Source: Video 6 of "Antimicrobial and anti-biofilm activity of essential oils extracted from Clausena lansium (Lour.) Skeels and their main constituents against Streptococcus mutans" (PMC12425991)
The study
The authors extract essential oils from the leaves, seeds and peels of the plant Clausena lansium, measure their main constituents, and test what the oils do to growth, biofilm formation and virulence gene expression in Streptococcus mutans UA159, a bacterium linked to dental caries.

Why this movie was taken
It is one of a series comparing wells of a 96-well plate: medium only, untreated bacteria, and bacteria with each oil at three doses. According to the supplement's list, this file is bacteria in BHI broth with seed oil (EOS) at 4.00 mg/mL, the highest of the three EOS doses filmed. One well is shown, in greyscale; no stain or fluorescent marker is described. Imaged on a Lionheart FX automated live cell imager at 4x, at 37°C with 5% CO2. The methods state one image every 30 min for 48 h, but the file has only 71 frames (about 69 distinct) and no printed clock, so the exact time per frame is unsure. Scale bar 2000 µm.

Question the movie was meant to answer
Does the appearance of the well bottom change over time with this dose of seed oil, and is any bacterial growth or biofilm visible?

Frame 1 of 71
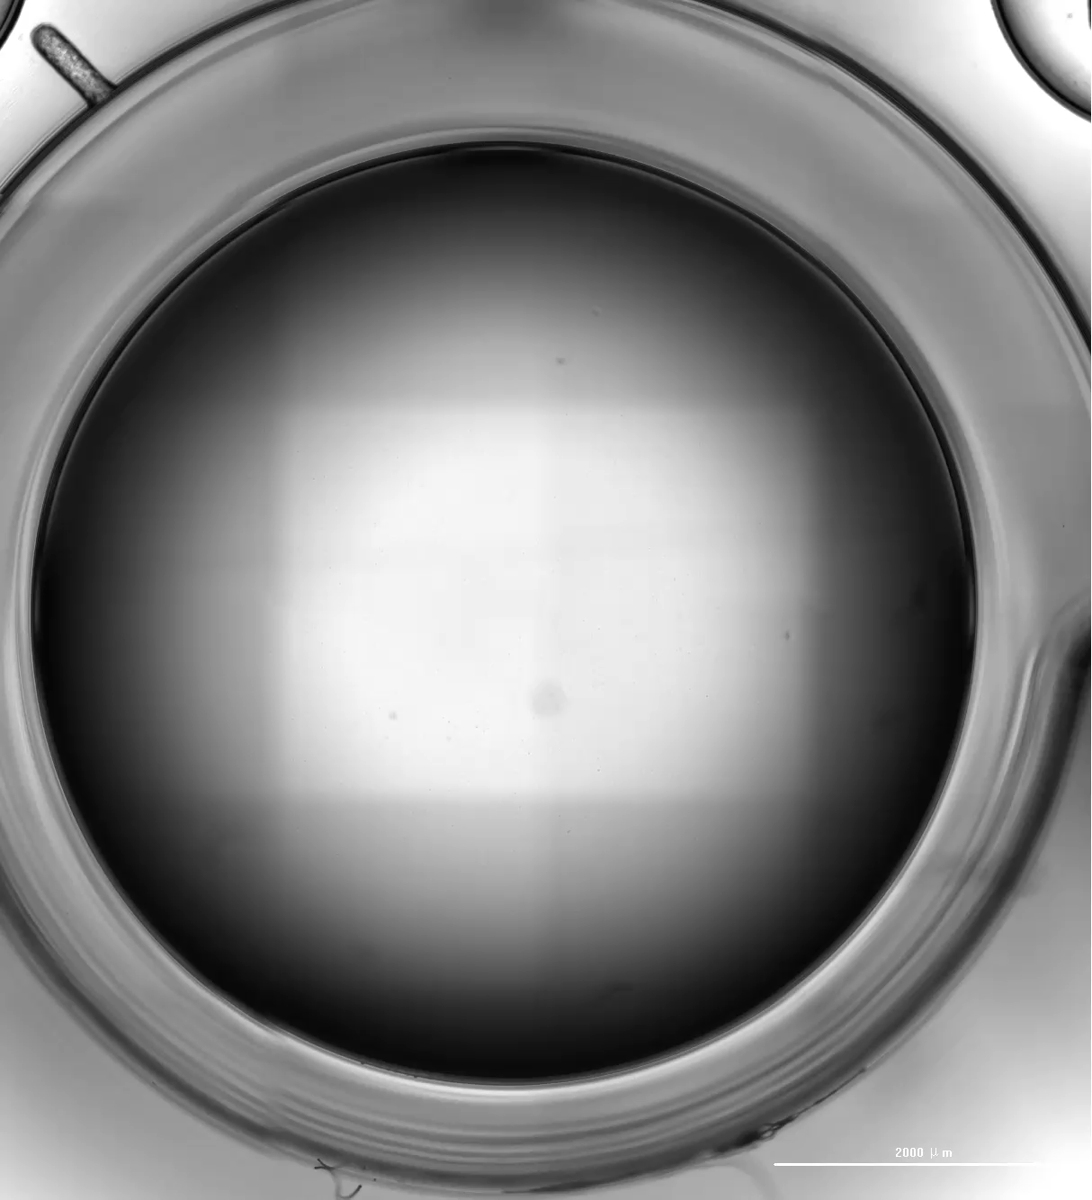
Streptococcus mutans UA159 is a non-motile coccus that grows in chains, ferments sugars to lactic acid and settles onto surfaces. In other work, its attachment relies on surface adhesins such as the antigen I/II protein SpaP. When sucrose is present, its glucosyltransferases also build sticky glucans that bind the cells into microcolonies and then a biofilm. BHI supplies glucose and peptides; the background mentions no added sucrose, so I can't assume a glucan-rich matrix here. The well tests whether cells can still divide and colonise the plastic floor in 4.00 mg/mL seed oil. In other work, *Clausena lansium* seed oil is mostly monoterpenes [PMC8490409], and another plant's oil made *S. mutans* membranes leaky [PMC10494717], which would hamper a bacterium that must pump out its own acid.

At the start, the bacteria have formed no visible biofilm. Single cells, under a micrometre wide, can't be resolved at 4x, and the untreated well of this series, which holds live cells, starts just as empty. The broth here does carry several dozen faint pinpoint specks, where the medium-only and untreated wells start with fewer than ten. That makes dispersed oil droplets or oil-clumped cells likelier than ordinary debris for most of them. The dark rim and blocky bright centre come from the meniscus and image tiling, not from cell density.

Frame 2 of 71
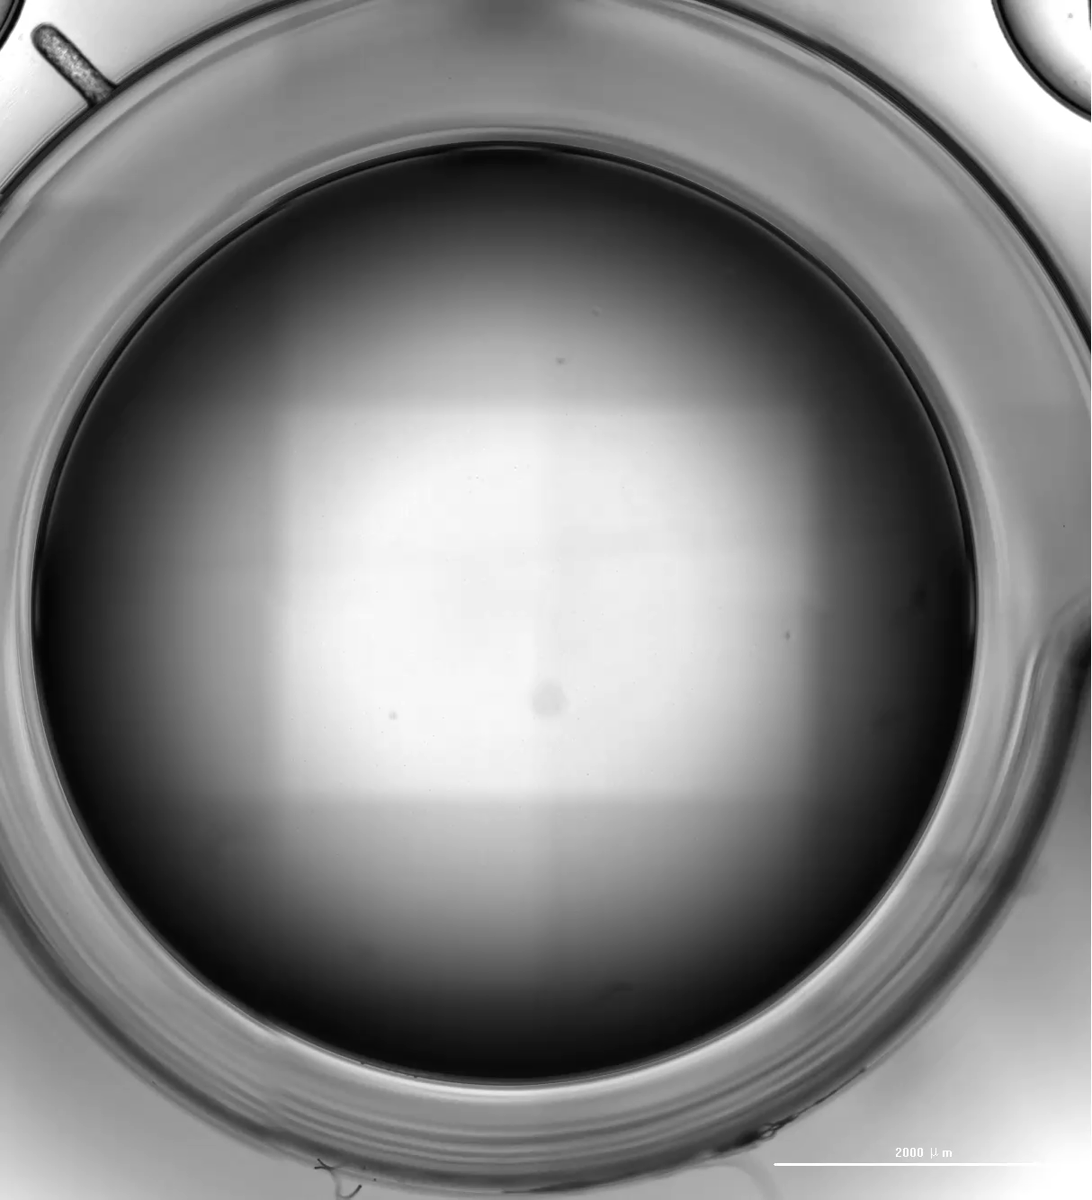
The bacteria have built nothing visible over this interval: no microcolonies have appeared and the floor is as clear as before. That can't yet be credited to the seed oil. One frame is probably about half an hour, and in other work *S. mutans* freshly moved into broth usually spends an hour or more in lag, remaking ribosomes and enzymes before it divides steadily. Even one doubling of a sparse inoculum would be invisible here.

The finest specks have not stayed put. A loose scatter near the round spot is gone, and a few similar dots now lie elsewhere, so these are probably particles drifting in the broth, such as oil droplets or small cell clumps, rather than attached, growing colonies. The round spot and larger specks keep their place and size, which makes them more likely fixed debris or plate marks than growing bacteria.

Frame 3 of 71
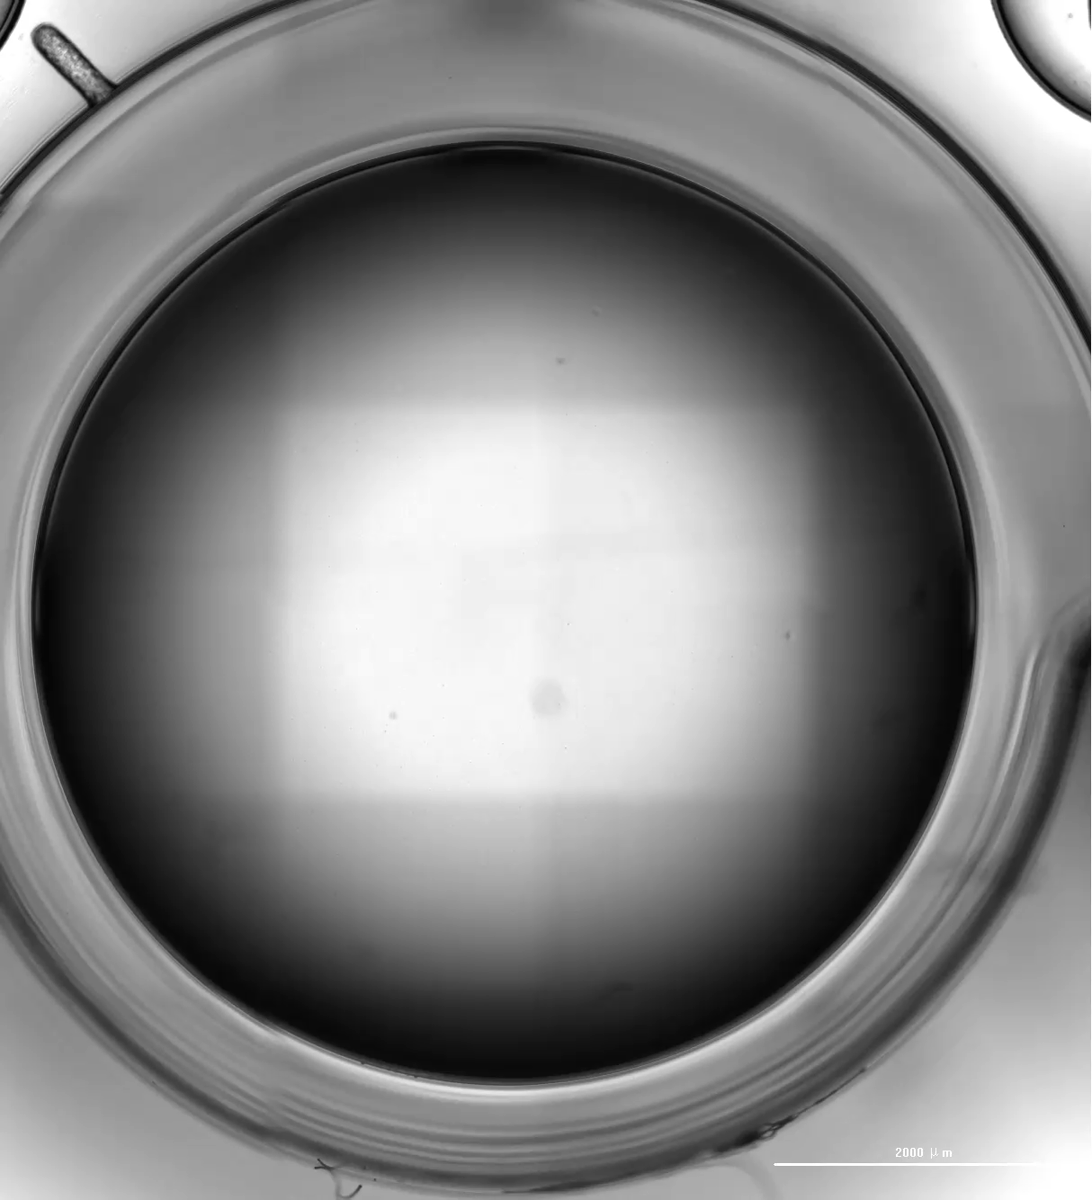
The bacteria still show no visible colonisation: no microcolony has appeared, and the floor is as clear as before. At probably about an hour in, lag alone is starting to look less sufficient. In this series' untreated well, presumably given the same inoculum, a couple of hundred separate spots mark the floor by this frame, probably settling or growing cell clumps. No such increase occurs here, so the seed oil may already be holding the cells back, or may keep them from clumping and settling. One frame can't separate those, nor stalled cells from dead ones.

The fine specks have reshuffled again, with the small cluster in the upper part of the well gone and a few new dots elsewhere, and they are no more numerous overall. Attached streptococci would behave differently: daughter cells stay linked in chains, so a founder that had gripped the plastic should hold its place and thicken from frame to frame. This turnover therefore supports the earlier reading of loose material, probably oil droplets or unattached clumps, carried by slow currents in the broth. The larger specks and round spot remain unchanged, again arguing against growth there.

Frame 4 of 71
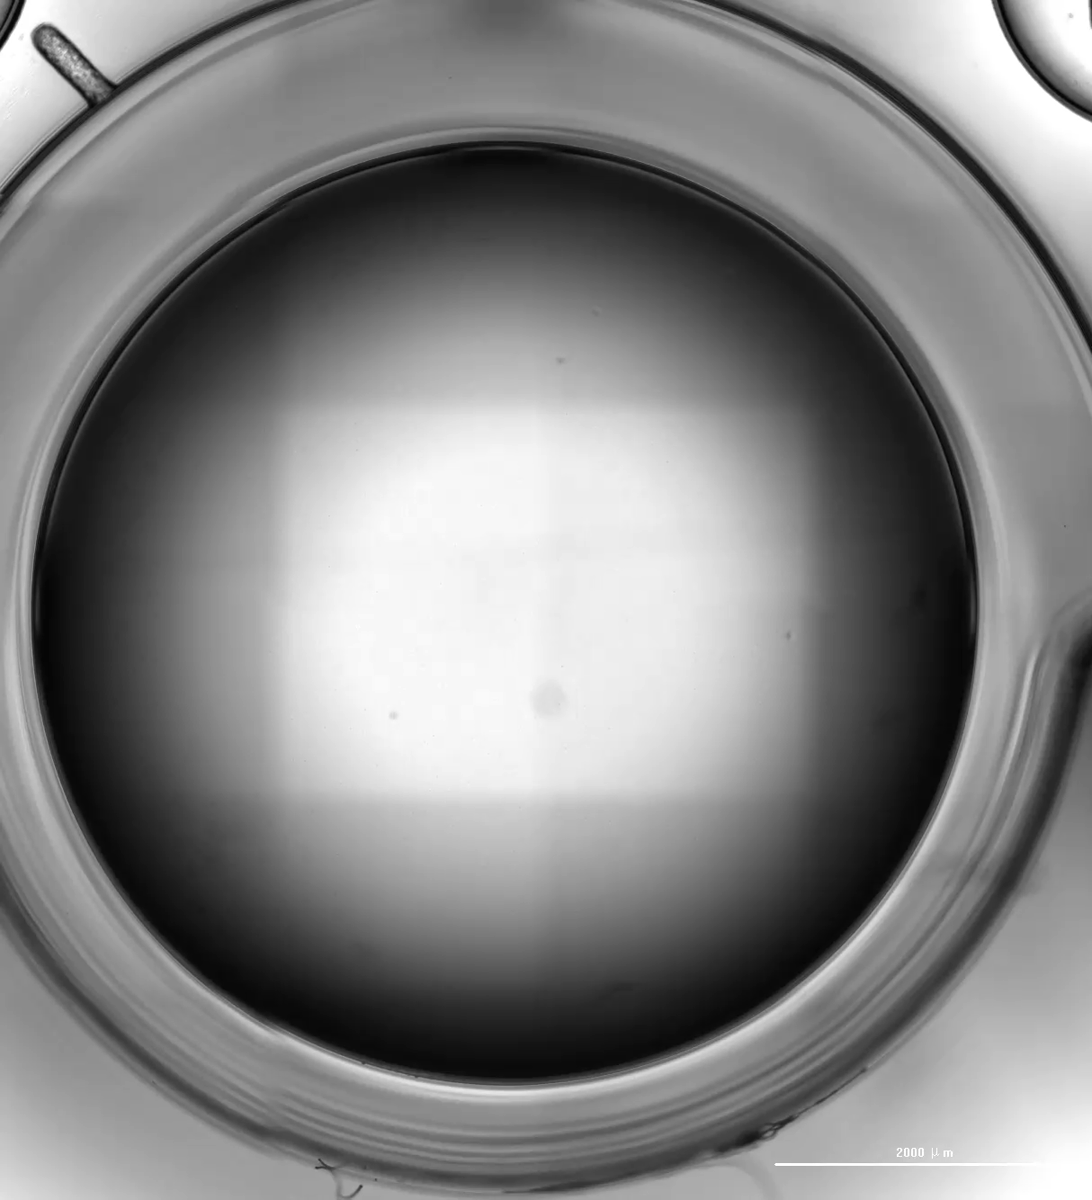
The bacteria still have not visibly colonised the floor: no microcolony or film has appeared, and the larger specks and the round spot have neither grown nor gained neighbours. At probably an hour and a half to two hours, that absence is already informative. The untreated well of this series now carries about three hundred spots and its broth has begun to dim, so early growth can be seen at 4x. The clear, undimmed broth here therefore points to early restraint by the seed oil, unless this well received fewer cells. It still can't tell a longer lag imposed by the oil from a complete stop.

The finest dots again fail to persist or accumulate, so no settled cell clump is seeding growth where they lay. They are becoming fewer, and the medium-only well shows almost none, so most are real drifting particles rather than image noise. Dispersed oil droplets that are dissolving, merging or leaving the plane of focus would fit best.

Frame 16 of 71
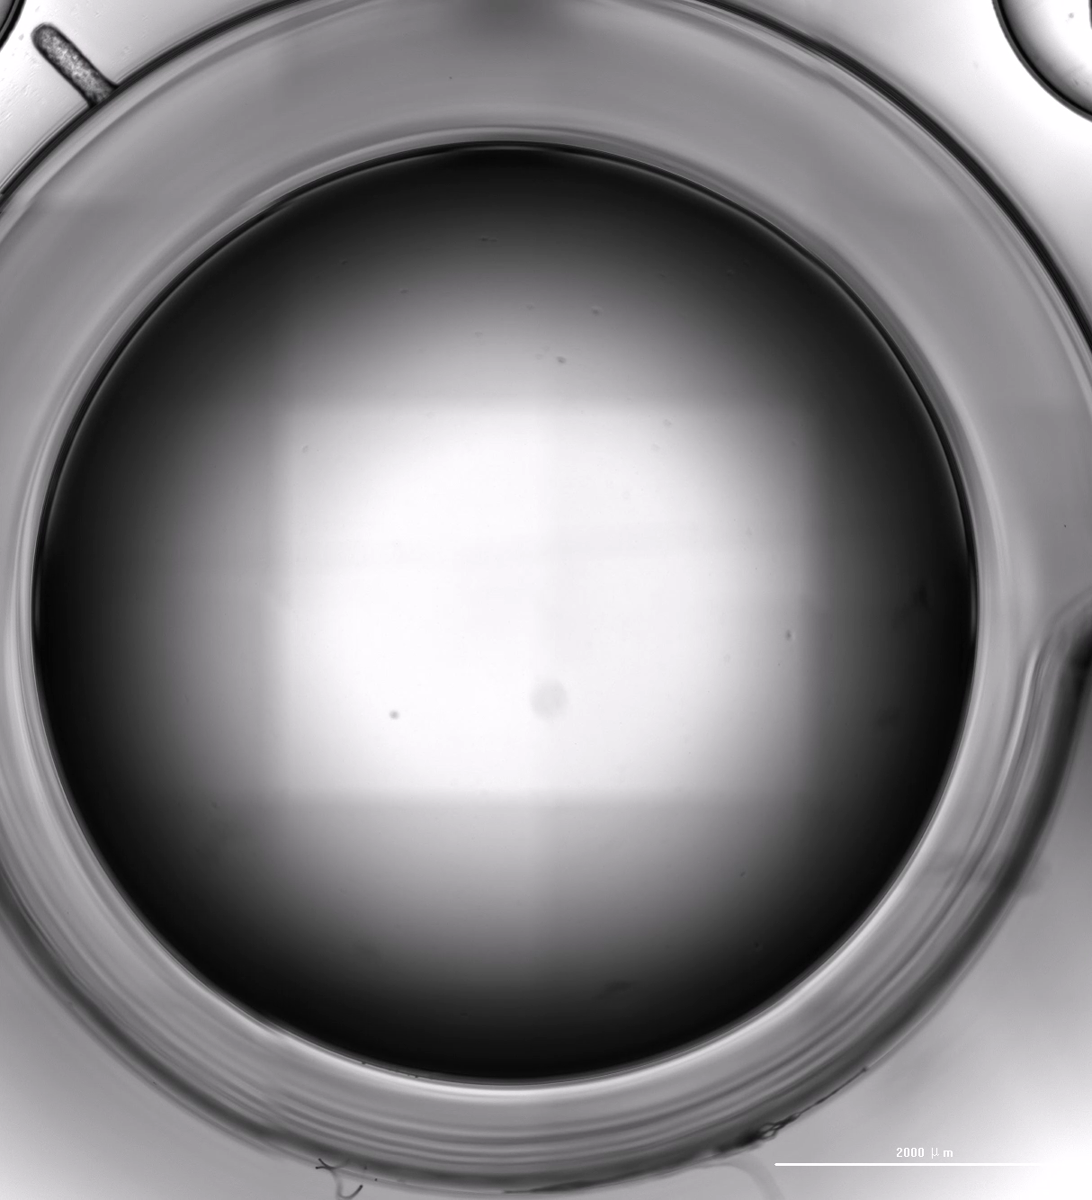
The bacteria still have no visible biofilm at probably 7 to 10 hours, and the broth has become clearer rather than cloudier. In other work, UA159 doubles about every 1.6 hours in BHI [PMC6141683]. The untreated well of this series clouded within the first few frames and is by now almost opaque, its bright centre included. Here the floor stays smooth and the centre has brightened, so the seed oil has strongly restrained growth; slow onset of a normal culture no longer explains it. The frame can't tell stalled cells from dead ones.

The brightening is greater than in the medium-only well over the same time, and the drifting dots have thinned out. A haze of oil droplets is probably dispersing, by rising, merging, dissolving or evaporating. A sparse set of small specks now holds its place, mostly in the upper part of the well. Over the latest few frames they neither enlarge nor merge, as dividing chains should, so settled oil, precipitate or non-growing clumps seem likelier than microcolonies. Some may have been present before, since the earlier image was softer.

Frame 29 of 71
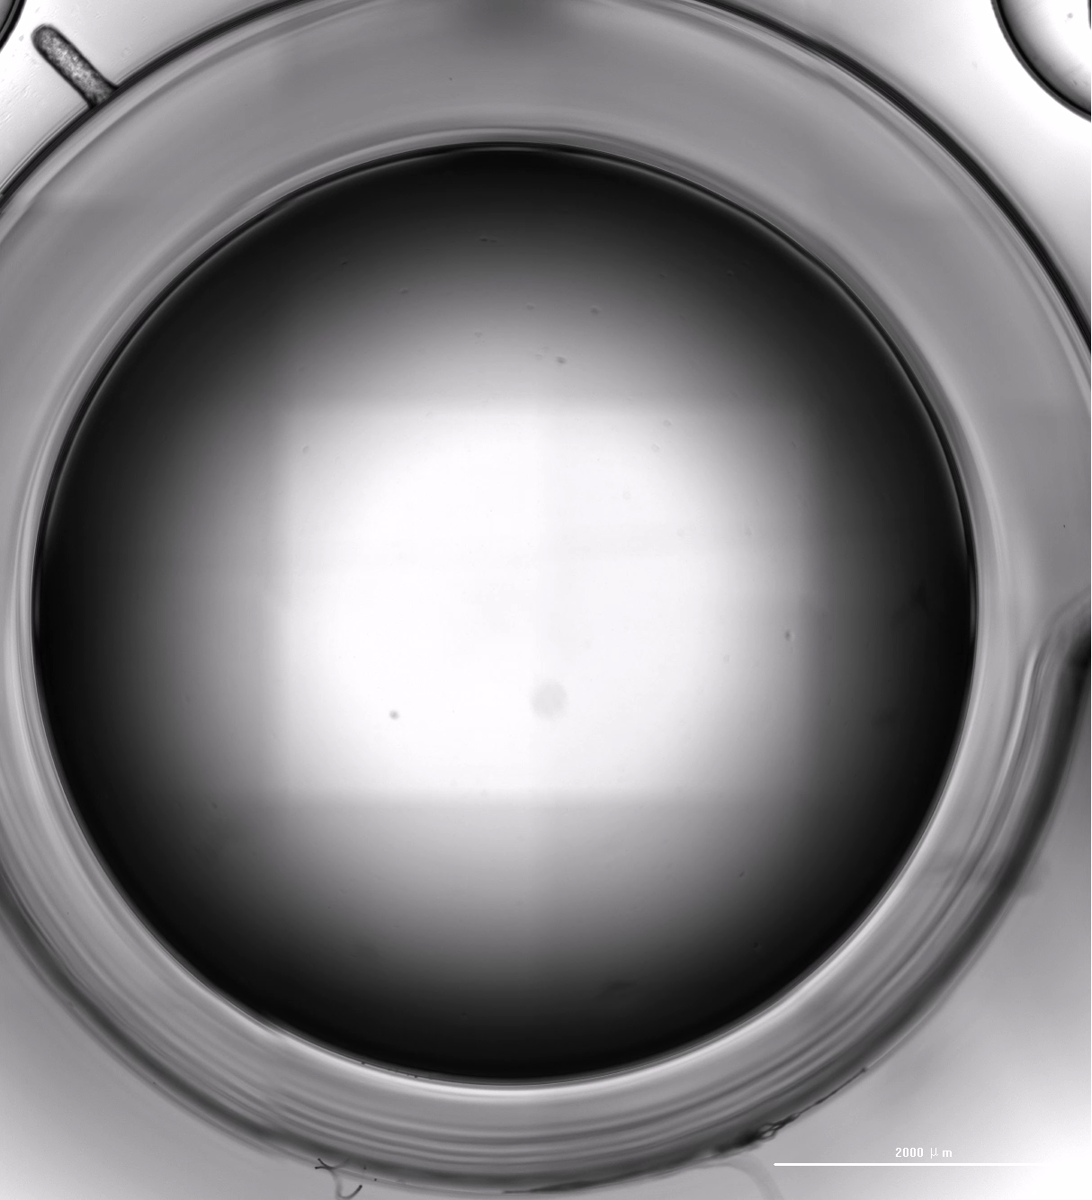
The bacteria still build no visible biofilm at probably 14 to 19 hours, by which time the untreated well of this series has long been opaque. The floor here stays smooth and the centre has brightened a little more. If terpenes are making membranes leaky, cells may spend their ATP pumping protons rather than dividing. The oil's volatile constituents could evaporate at 37°C and release survivors. In the well with 1.00 mg/mL seed oil, the first few irregular dark clumps have just appeared and are growing, but no such escape is visible at 4.00 mg/mL.

The stationary specks keep their places and sizes, which supports settled oil, precipitate or non-growing clumps. One or two faint dots now show near the edge of the bright centre, too few to indicate colonisation. The outer shading has crept slightly inward. The well with medium alone shows a similar creep, so it probably reflects a changing meniscus and not bacterial growth. The centre is nearly saturated and could hide slight clouding, but not clouding like that of the untreated well.

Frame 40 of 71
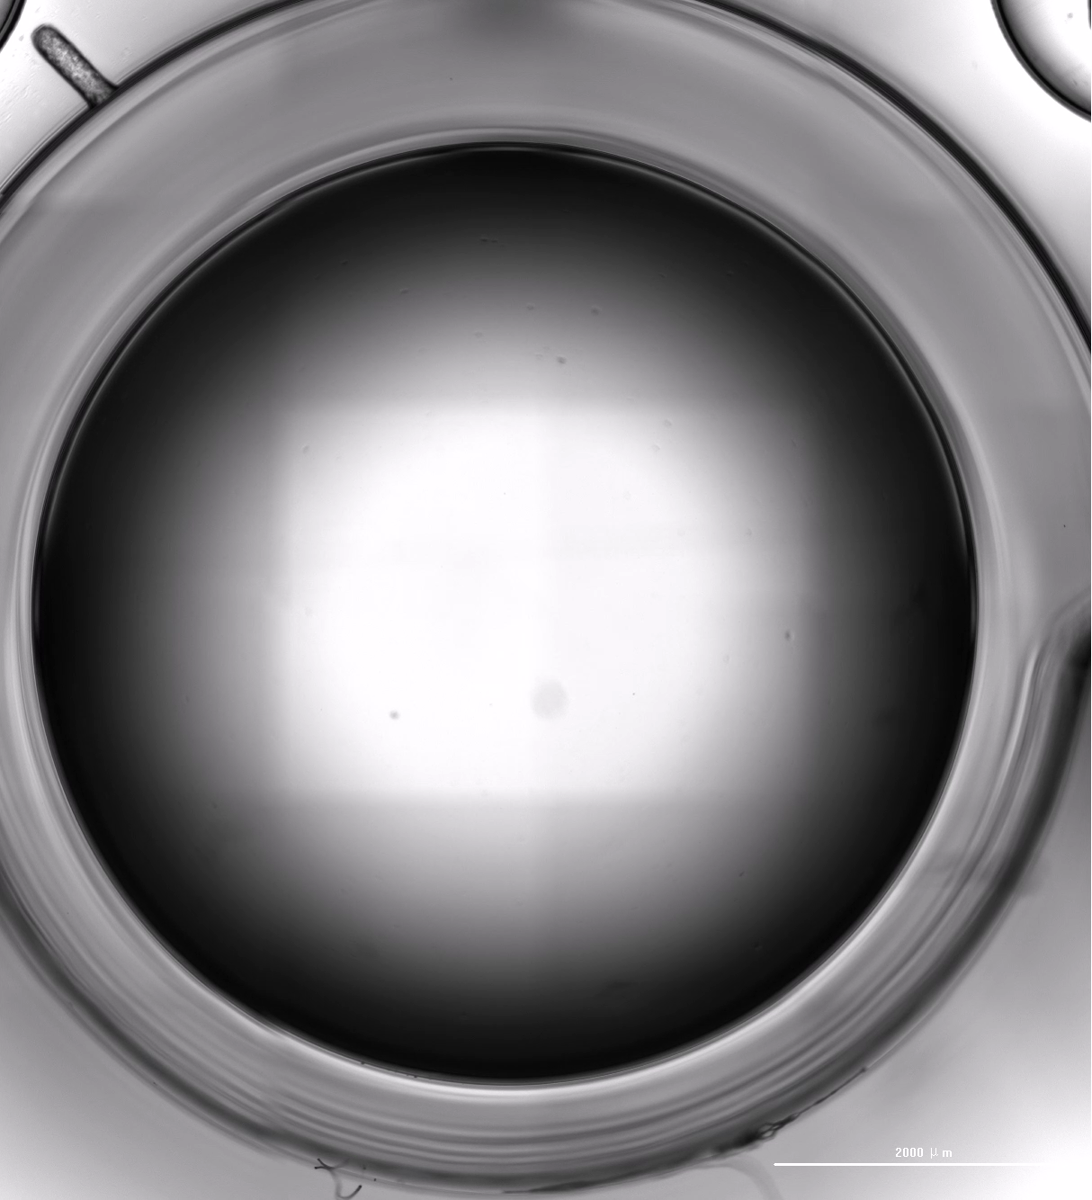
The bacteria still form no visible biofilm at probably 19 to 27 hours, and nothing on the floor has clearly changed since the last note. The established specks have neither enlarged nor gained satellites over those hours, which further weakens the idea that any is a dividing microcolony. A few pinpoint dots in the bright centre appear only in this frame, so they are more likely drifting particles or noise than newly attached chains.

The longer wait also tests for escape. In the 1.00 mg/mL seed oil well, scattered clumps have by now grown into dark, lobed masses several hundred micrometres across, so regrowth from a few founders is easy to see at this magnification. None appears here, which means restraint is stronger or longer than at 1.00 mg/mL. The 2.00 mg/mL well also lacks such masses so far, so this frame can't yet distinguish killing from a long delay. Either enough oil remains or few cells are viable, and a thin, even film or dispersed cells could still escape detection.

